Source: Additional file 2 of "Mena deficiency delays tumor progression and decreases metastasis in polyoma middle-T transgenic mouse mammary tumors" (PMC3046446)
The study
The authors cross mice lacking Mena, an actin-binding protein that regulates cell shape and motility, with MMTV-PyMT mice, which develop mammary tumors, and test what Mena does in tumor progression, metastasis and mammary gland development.

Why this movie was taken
It is the Mena wild-type member of a set of three (wild type, heterozygote, null) used to score tumor cell movement inside primary tumors. Intravital multiphoton microscopy of a mammary tumor in a living mouse; single panel. White = CFP tumor cells; green = GFP macrophages (Csf1r-EGFP); black = tumor stroma and vasculature. The movie covers 30 min in 15 frames; the methods give 2 min per image volume, so frames are probably about 2 min apart. The caption says 60x, the methods a 20x water objective. No clock or scale bar is printed. Whether each frame is one optical section or a projection is not stated. The authors count a movement event when a cell shifts by at least one cell diameter.

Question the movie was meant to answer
Do tumor cells change position within a Mena wild-type primary tumor over 30 min, and if so, which ones and how much?

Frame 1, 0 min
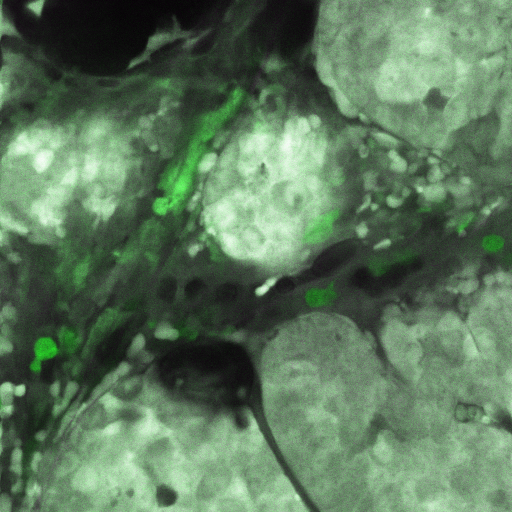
This mammary carcinoma grows as packed nests of CFP-labelled epithelial tumor cells, divided by stroma that carries vessels, matrix and Csf1r-EGFP macrophages. Cells deep in a nest are held by their neighbours, whereas cells at the margins and in the stroma have room to crawl. In other work on PyMT tumors, macrophages supply EGF and tumor cells supply CSF-1, so the two attract each other and often move together along collagen or toward vessels. Mena, present here at wild-type levels, is known to protect growing actin filament ends from capping and so support protrusion. The movie asks which tumor cells shift by at least a cell diameter.

Most tumor cells now sit in large nests with mostly smooth, sharp borders. CFP brightness differs between nests, perhaps through expression or depth. Outside them, small rounded or elongated CFP-positive cells or fragments lie scattered beside the central nest and in files along the lower-left stroma, where their alignment suggests guidance by fibers or a vessel wall. Macrophages are mostly stromal: some are rounded, while a long strand, probably several cells, runs between two nests. The dark stromal cavities could be vessels or fat cells. These loose cells are the likeliest movers, but shape alone does not show migration.

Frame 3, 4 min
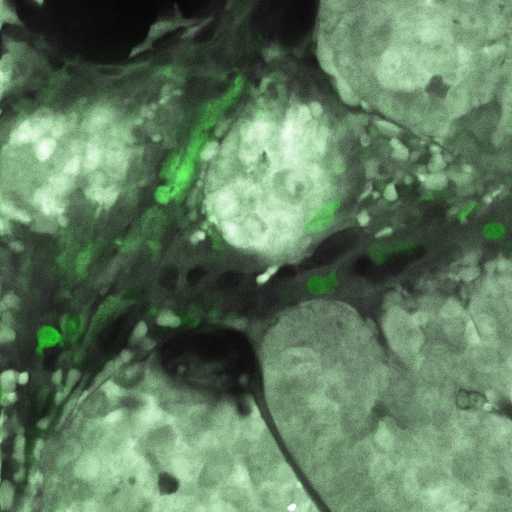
Over these 4 min the tumor cells mostly hold their places while individual macrophages remodel their edges. Nests, cavities and stromal cells all shift together, so this is whole-tissue drift, from the animal or stage, and should not be scored as migration. Once it is discounted, no tumor cell has clearly moved a full diameter: the packed nests keep their internal pattern and the aligned CFP-positive cells at the lower left keep their spacing. Among the loose cells beside the central nest, one curved profile switches to a teardrop between 2 and 4 min, which could be a cell changing shape or a slight change in focal depth.

The brightest rounded macrophage at the lower left is drawing in the small knob it carried. The knob shortens at each step and is a short stub at 4 min, while the body barely advances. Retraction of this kind probably reflects actomyosin contraction as the cell samples its surroundings. By contrast, the macrophage below the central nest keeps a thin process that it already carried at 0 min, and the macrophage at the nest's margin keeps its outline. The long macrophage strand stays put.

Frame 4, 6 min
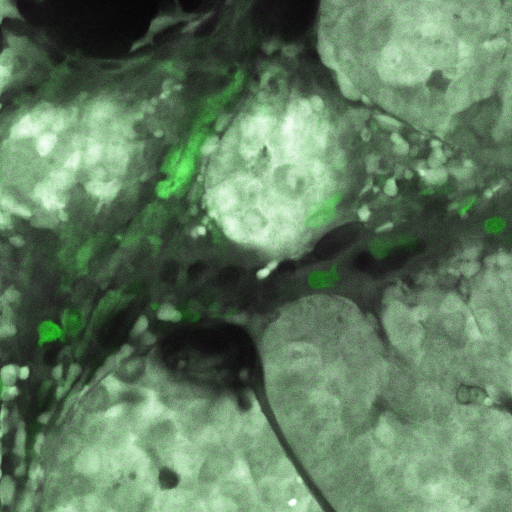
No tumor cell migrates by a cell diameter over these 2 min. Nests, cavities and stromal cells again shift together by a similar amount, as expected if breathing or settling moves the whole tissue. Once that is discounted, the bright central nest keeps its internal pattern and smooth edge, which fits cells held by their neighbours. The loose CFP-positive cells beside it also keep their spacing, so they are not streaming. The teardrop-shaped cell stays in place with its narrow end perhaps slightly more drawn out, which could be a small protrusion, a tethered tail or a focus change.

Macrophages also reshape without travelling. The brightest one at the lower left continues to withdraw its knob, now only a pointed corner on a broader, more angular body, probably through cortical contraction. The one below the central nest keeps the thin process it has carried since 0 min, so that extension has lasted at least 6 min and may be adhering to matrix. The macrophage at the nest margin does not change.

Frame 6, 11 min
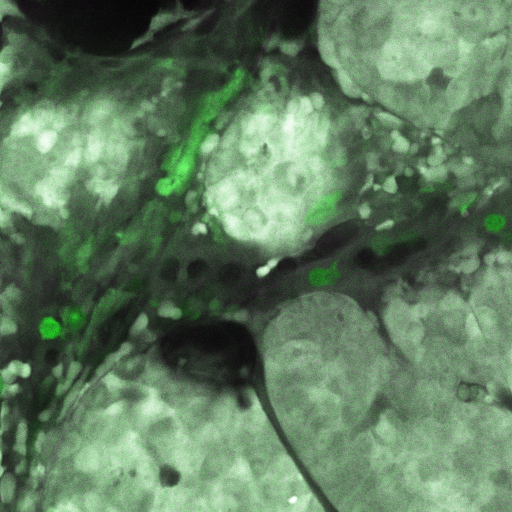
Most tumor cells still hold their places, while the clearest activity is a macrophage changing shape on the spot. The brightest macrophage at the lower left stays angular until about 9 min, then rounds up by 11 min without leaving its neighbours once the small tissue drift is discounted. Its knob is now fully withdrawn, so rounding probably reflects cortical actomyosin tension between bouts of probing. Its neighbour gains a bright GFP spot, and the macrophage at the far right also looks slightly rounder. The one below the central nest keeps its thin process, now at least 11 min old, which strengthens the case for a stable attachment.

A few CFP-positive bodies do shift. A small bright one between the left nest and the long macrophage strand has crept toward the strand by most of its own diameter since 0 min, while its neighbours stay fixed. On the central nest's left margin, an elongated body sits farther down the border at 11 min than at 9 min, although the rounded body above it holds still. It may be crawling, or an oblique cell may be crossing the plane. The loose cells on the nest's other side and the lower-left file keep their general arrangement.

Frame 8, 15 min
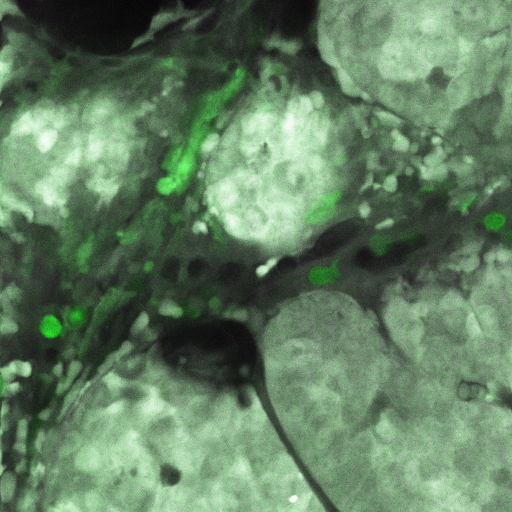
The packed tumor cells still hold their places between 11 and 15 min, but some loose CFP-positive cells are moving slowly. The small bright body between the left nest and the long strand keeps creeping toward the strand and has now covered slightly more than its own diameter since 0 min. In the loose cluster on the central nest's other side, one cell broadens sideways until the dark gap separating it from the cell beneath is filled. Both changes build up gradually against stable neighbours, so cell movement fits better than drift. The elongated body on the central nest's left margin slides a little farther and dims, so crawling and leaving the plane are both possible.

The brightest macrophage at the lower left trades its bumpy edge for a smooth, slightly oval one without leaving its neighbour, as expected if cortical tension is keeping it rounded. The macrophage below the central nest keeps its thin process, now at least 15 min old.

A small GFP-positive body appears by 15 min in the stroma just left of the row of small cavities, where none was distinct at 13 min. It could be a macrophage or its process entering this plane, but no path to it is visible.

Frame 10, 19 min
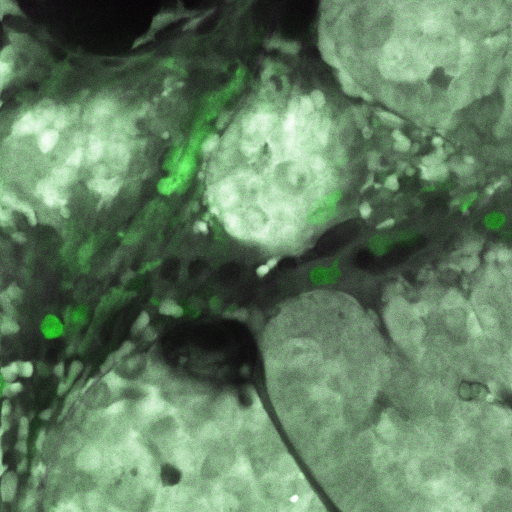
The small GFP-positive body beside the row of cavities now behaves like a living macrophage or its process. It is compact at 15 min, spreads into a short, irregular shape with pointed ends by 17 min, and becomes a slender spindle by 19 min, lying roughly along the slanting stromal strands. Neighbouring cavities and cells keep their layout, so a depth shift alone explains this poorly. Actin-driven protrusion along matrix is likely, although more of an existing cell could be entering the plane. It has lengthened in place more than it has travelled.

The brightest macrophage at the lower left loses its smooth outline and becomes angular again by 19 min, so its rounding was reversible, as expected of repeated cortical remodelling. The GFP spot in its neighbour softens. The macrophage below the central nest keeps its process, now at least 19 min old.

No tumor cell moves a full diameter in these 4 min. The small body near the long strand almost pauses, and the teardrop-shaped cell rounds up. A curved CFP-positive rod at the edge of the nest left of the strand has a longer, more hooked tip, perhaps a cell extending along the nest border, though more of it could be entering the plane.

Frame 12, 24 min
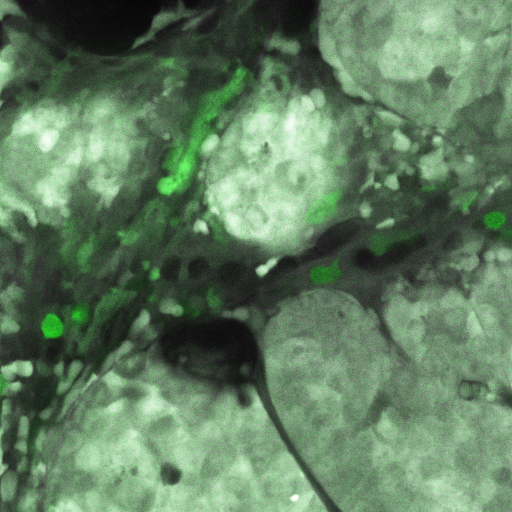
The slender GFP-positive body beside the row of cavities changes form abruptly. By 21 min two small, rounded profiles have replaced the spindle, the lower one brighter and lying about its own width below it, and both persist at 24 min. A macrophage may have drawn in its extension and gathered its cytoplasm into lobes joined outside this plane, but two cells or processes crossing the plane would look the same. The extension noted at 19 min was therefore short-lived, and calling this a single cell is less certain. Below the cavities, another GFP-positive profile lengthens upright by 24 min.

The brightest macrophage at the lower left is still angular at 21 min and becomes a smoother oval by 24 min, repeating its reversible reshaping in place, while its neighbour's GFP spot sharpens again. The macrophage below the central nest keeps its process, now at least 24 min old.

Tumor cells make no clear one-diameter movement within these 5 min. Next to the lower-left file, however, a CFP-positive wedge on the nest border grows a sharper tip, possibly a cell edge pushing into the stroma. The CFP-positive cell between the long strand and the central nest looks slightly brighter but stays in place, as a slight depth shift would produce.

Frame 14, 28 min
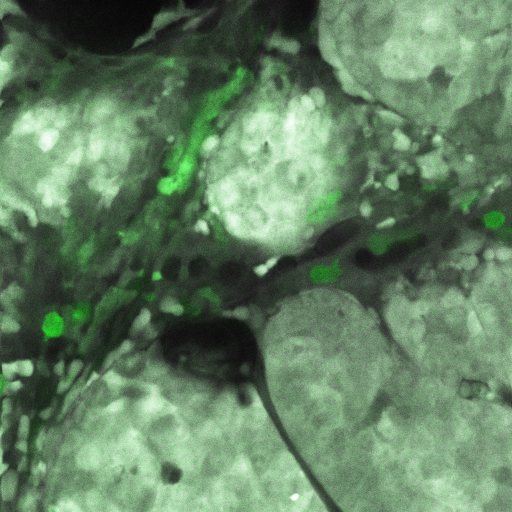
Macrophages keep remodelling while most tumor cells hold their places. Beside the row of cavities, the upper of the two GFP-positive profiles fades by 26 min, leaving one bright, compact body that persists at 28 min with only a faint trace beside it. A macrophage could be gathering a lobe into its main body by actomyosin contraction, though the lobe could also have left the plane.

Below the same cavities, the upright GFP-positive profile leans over by 26 min and becomes longer and bent by 28 min. Nearby CFP-positive cells stay put, so local protrusion is more likely than drift.

The brightest macrophage at the lower left stays in place and pushes out a small new point by 28 min, on the side where its knob had been, while its neighbour's GFP spot softens again. The macrophage below the central nest keeps its process, now at least 28 min old.

The small CFP-positive body near the long strand speeds up. It is now about two of its own diameters from its 0 min position and close to the strand, and a dimmer CFP-positive body behind it has shifted the same way. It could be the bright front of a migrating tumor cell or a fragment being carried. The packed nests and the lower-left file show no one-diameter movement.

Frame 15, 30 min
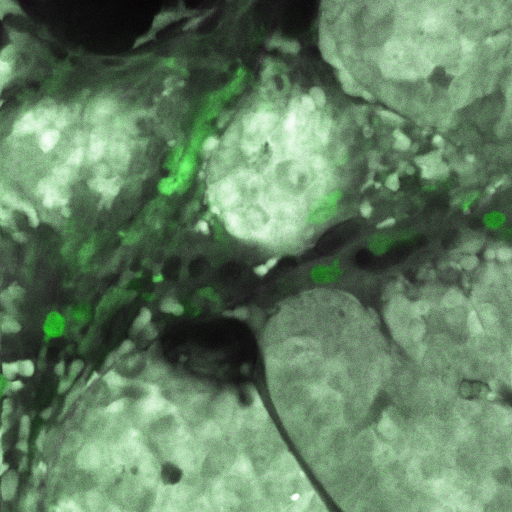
The packed tumor nests finish the 30 min essentially where they began, while a few loose CFP-positive cells have moved. The small bright body near the long macrophage strand ends more than two of its own diameters from its start, a distance close to one macrophage body. In the loose cluster, the spreading cell now carries a pointed lobe, and that edge has advanced by about a cell width since 0 min while its opposite edge has withdrawn much less. This looks like protrusion more than whole-cell migration. Slow, steady change against stable neighbours argues against drift, though depth could contribute.

Macrophages keep reshaping. The brightest one at the lower left becomes a taller oval and its new point lengthens. A thin GFP-positive streak now lines up beneath that point, where a dim GFP-positive body had been. The macrophage may be extending a process again, or a second cell may be stretching toward it. Beside the cavities, the compact body becomes broader and flatter, and the bent profile below stays arched. The macrophage below the central nest keeps its process through all 30 min.

Neighbours and matrix probably confine most tumor cells, and movement in depth could be missed. Mena's effect can only be judged by scoring many fields across genotypes.

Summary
This mammary carcinoma holds CFP-labelled tumor cells in packed nests, while Csf1r-EGFP macrophages occupy the stroma between them. Nests, cavities and stromal cells shifted together, mostly during the first 6 min, so this was tissue drift rather than migration. The nests kept their internal patterns through 30 min, probably because neighbours and matrix confine the cells. A few loose CFP-positive cells did change position or shape. A small bright body between the left nest and the long macrophage strand crept toward the strand throughout, covering more than two of its own diameters. A cell in the loose cluster beside the central nest spread sideways, filling the gap to its neighbour by 15 min and pushing one edge out by about a cell width by 30 min.

Macrophages remodelled faster, mostly in place. The brightest, at the lower left, withdrew a knob between 0 and about 9 min, alternated between angular and rounded outlines, then put out a new point at 28–30 min. Beside the row of small cavities, a GFP-positive body appeared at 15 min, became a spindle by 19 min, appeared as two profiles at 21–24 min, and was a single compact body by 26–30 min. Actin protrusion and actomyosin contraction probably drive these changes, though slight depth shifts contribute.

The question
Most tumor cells did not change position in this Mena wild-type field: once drift is discounted, the nests and the lower-left file match between 0 and 30 min. The clearest exception is the small CFP-positive body near the long strand. Its path exceeds the one-diameter threshold if its own size is used, and is about equal to one macrophage body. Whether it counts as a migrating tumor cell depends on whether it is a whole cell, the bright front of the dimmer body behind it, or a fragment. The spreading cell in the loose cluster moved its edge more than its body. An elongated body on the central nest's left margin also slid down the border between 9 and 15 min, but dimmed as if leaving the plane. Comparing 6, 15, 24 and 30 min, after most drift had ended, shows these best. The movie therefore supports slow movement by a few loose cells and little in the nests. Crowded or dim cells are hard to follow, movement in depth could be missed, and one field cannot establish how Mena affects motility.

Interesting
1. Macrophages differ in stability. The lower-left one withdraws a knob, reshapes repeatedly and extends again, whereas the one below the central nest carries a thin process from 0 to 30 min. This could reflect weak versus stable adhesion. I am confident of the shapes, not the cause; imaging collagen by second harmonic and blocking integrins would test it.

2. The GFP-positive body beside the cavities may be a macrophage probing matrix or a vessel wall, spreading and retracting within about 10 min. Confidence is moderate, because several cells could cross the plane. Volume imaging with a vascular dextran would separate these.

3. The small CFP-positive body creeps toward the macrophage strand. In other work, tumor cells supply CSF-1 and macrophages EGF in a paracrine loop [PMC5894135], so attraction is possible, but a tumor cell fragment carried by an unlabelled or dim cell would look similar. Many other CFP-positive bodies in the stroma are equally small and could be dying fragments or thin slices of living cells. Confidence is high in the movement and low in the cause; depth stacks, a caspase reporter or annexin V, and blocking CSF-1 or EGF receptors would distinguish these.

